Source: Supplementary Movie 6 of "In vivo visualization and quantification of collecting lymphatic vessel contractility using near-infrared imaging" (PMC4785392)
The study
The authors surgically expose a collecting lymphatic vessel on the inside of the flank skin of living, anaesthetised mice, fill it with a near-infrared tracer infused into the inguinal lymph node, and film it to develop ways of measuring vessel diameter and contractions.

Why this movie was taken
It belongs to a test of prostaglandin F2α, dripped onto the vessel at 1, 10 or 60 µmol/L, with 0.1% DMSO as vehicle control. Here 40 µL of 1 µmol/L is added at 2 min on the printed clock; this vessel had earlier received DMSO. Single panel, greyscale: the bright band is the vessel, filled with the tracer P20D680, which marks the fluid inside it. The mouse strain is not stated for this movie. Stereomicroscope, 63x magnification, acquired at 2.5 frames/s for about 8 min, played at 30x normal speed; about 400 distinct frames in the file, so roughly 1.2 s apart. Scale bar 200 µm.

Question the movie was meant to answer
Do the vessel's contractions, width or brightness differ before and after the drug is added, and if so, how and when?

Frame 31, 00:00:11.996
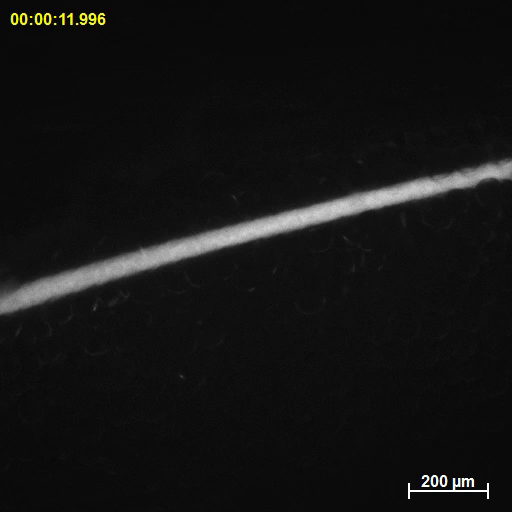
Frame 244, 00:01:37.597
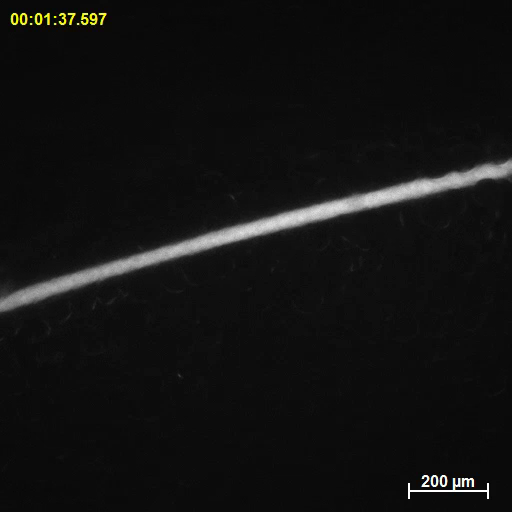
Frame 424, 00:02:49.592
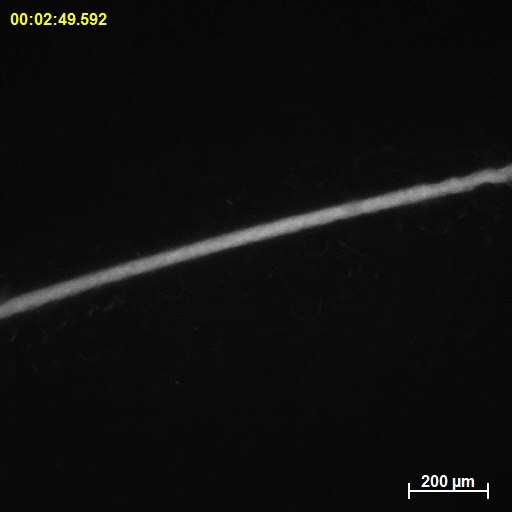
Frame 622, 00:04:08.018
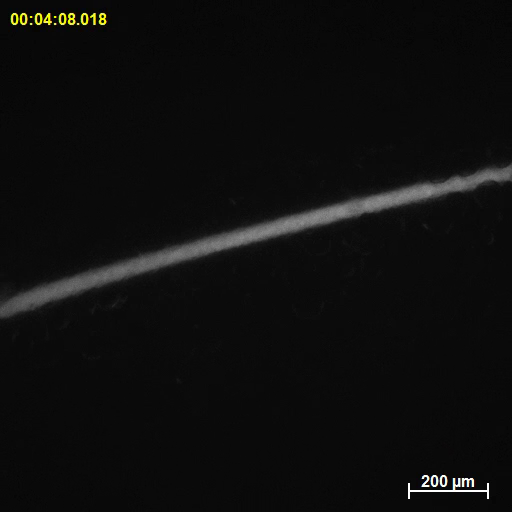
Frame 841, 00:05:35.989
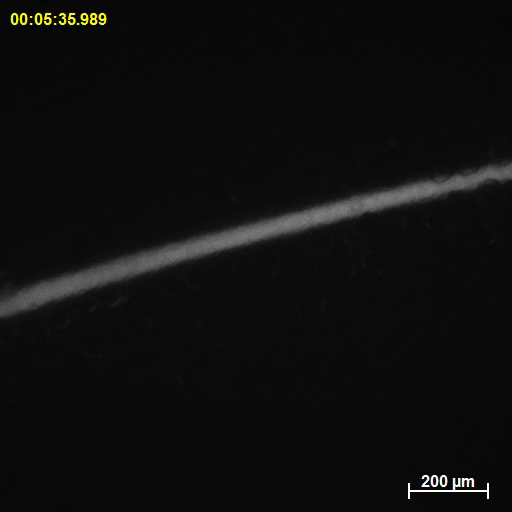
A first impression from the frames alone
Rate roughly doubles while stroke volume falls to match, so estimated output per minute hardly changes. Seen: about 4 beats/min with lumen 62 to 40 µm before the drop; about 9/min with 45 to 33 µm at the peak; about 5/min with 57 to 33 µm late. Derived, if the lumen is round: the difference of squared widths times rate differs by only about 5-10% between baseline and peak, and is at most modestly higher late. Inference: the stretch may be limited by inflow, so PGF2α changes how a fixed supply of lymph is divided into beats rather than how much is pumped. Raised tone or shortened filling could both produce the narrower relaxed lumen. A frequency-only readout would wrongly suggest stronger pumping.

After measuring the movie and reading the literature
Faster lymphatic beats are smaller; output changes little
In one mouse lymph vessel given a low dose of prostaglandin F2α, beating briefly more than doubled while each beat became about half as large, so a width-based estimate of output rose only about 10-30% (up to about 50% if the vessel flattens); true flow was not measured.

First, what could not be tested: flow, pressure and drug-free pacing. Cause therefore stays open.

A collecting lymphatic works like a small heart: it fills, squeezes, refills. The reader said that after 1 µmol/L PGF2α this vessel doubles its rate, shrinks its stroke and pumps about the same, and inferred that inflow sets the limit.

The beats are as described, in one vessel and 41 beats. Rate goes from 4.0/min to 9.4 at the peak (5 beats) and 4.6 late. Relaxed/contracted width goes from 50/34 to 40/29 µm, then 46/31. Round-lumen stroke falls 45%, then mostly recovers.

'Hardly changes' is roughly right for a round lumen: output is 1.20-fold (1.09-1.30) at the peak and 1.02-fold late. It is 1.47-fold if the lumen flattens, the light does not scale as for a uniform cylinder, and coarse sampling trims fast beats most. A larger true rise cannot be excluded.

Elsewhere the result is mixed. DMSO on the same vessel produces no fast run. The 10 µmol/L vessel resembles this one (rate 1.9-fold, output 1.1-fold); at 60 µmol/L output falls to a quarter. Near-constancy holds in 2 of 3 drug vessels.

The inflow idea is weakly supported: before the drug, widening slows well before the next beat, and early refill speed is not fixed. A simpler account is that quick beats interrupt refilling. Stroke follows the preceding interval in the fast run (r = 0.88, n = 11), and shortened filling time predicts 672 µm² against 1021 at rest and 523 measured. That covers about 70% of the loss. All 5 fast beats lie below the prediction, so slower filling or tone matters too. The interval link was absent at the same stage in the 10 and 60 µmol/L and DMSO vessels, so I claim it for this vessel only.

The paper plots this movie (Fig 4b) and reports raised rate, without absolute output. It reports the reverse trade with an NO donor. Other work states that high rate and tone curtail filling (PMC10194823; PMC12148206), so the principle is known.

One caution remains. A score normalised to mean width reads 1.8-fold and 2.3-fold where round-lumen output is 1.2- and 1.1-fold (2 vessels). Pacing at 9/min without drug, with bead-tracked flow, would settle it.

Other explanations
1. Fixed inflow limits the stretch (reader's idea), about 12%. FOR: mean fill speed 109 before and 125 µm²/s in the fast run; output 1.02x late. AGAINST: baseline filling slows to 70 µm²/s and reaches 90% by 7.5 s, well before the next beat, so supply does not clearly end filling; early fill speed is not constant (162 to 106); output rises 20-24% at the peak; 60 µM collapses to a quarter. Fluid passing through at constant width is invisible.
2. Raised tone (narrow, stiffer relaxed vessel) as the main cause, about 25%. FOR: relaxed width falls and stays down late; early refilling is slower; all 5 fast beats fall below the time-only prediction; 60 µM narrows from 72 to 37 µm with tiny strokes. AGAINST: late stroke recovers to about 900 µm² while the narrowing partly persists.
3. Output truly rises and the near-constancy comes from geometry and sampling, about 40% (compatible with the main explanation). FOR: 1.47x if flat, sampling loss, light slope near 1. AGAINST: no flow data.
4. Drop, vehicle or defocus, under 5%. DMSO on the same vessel gives no fast run and a wider lumen.
5. Tracer dimming mimicking narrowing, under 10%. Relative edges are unaffected by brightness; fixed-level edges give 1.16-1.17.

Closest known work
NEAREST, PMC10194823 (opened), mouse popliteal lymphatics: rate and amplitude 'are not independent because a high frequency can limit the time for diastolic filling and thus reduce contraction amplitude'. Same principle; different drug, ex vivo.
PMC12148206 (opened): amplitude falls with outflow pressure partly because 'both frequency and tone are increased, which together compromise diastolic filling'. Same two causes; different stimulus.
PMC7763507 (opened), review: warming raises rate and lowers stroke, and flow rises; high pressure raises rate but flow falls. Same trade, different stimuli and net results.
PMC4785392 (source): rate and tone effects of PGF2α, NO donor trade.
PMC3978029 (opened) and PMC10492848 (opened): no matching result in the passages read.
LEFT AS NEW: a beat-by-beat stroke, interval and output account for PGF2α in vivo, in 1 vessel, and the gap between normalised score and absolute output in 2 vessels. Ten searches found no PGF2α stroke-volume paper in the open collection; older papers outside it were not checked.

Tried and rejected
An earlier draft said the refill curve predicted 540 (baseline) and 450 µm² (late), so time explained nearly all the lost stroke; the per-beat calculation gives 672 and 571 and that claim is withdrawn. Extending the interval law to other vessels: failed in 10 µM, 60 µM and DMSO. Summed fluorescence as volume: tracer brightness varies within and between beats. Conduction lag: too short for 0.8 s sampling. Tracer fronts as flow: none resolved. Movie 9: viewed, no usable baseline beats.

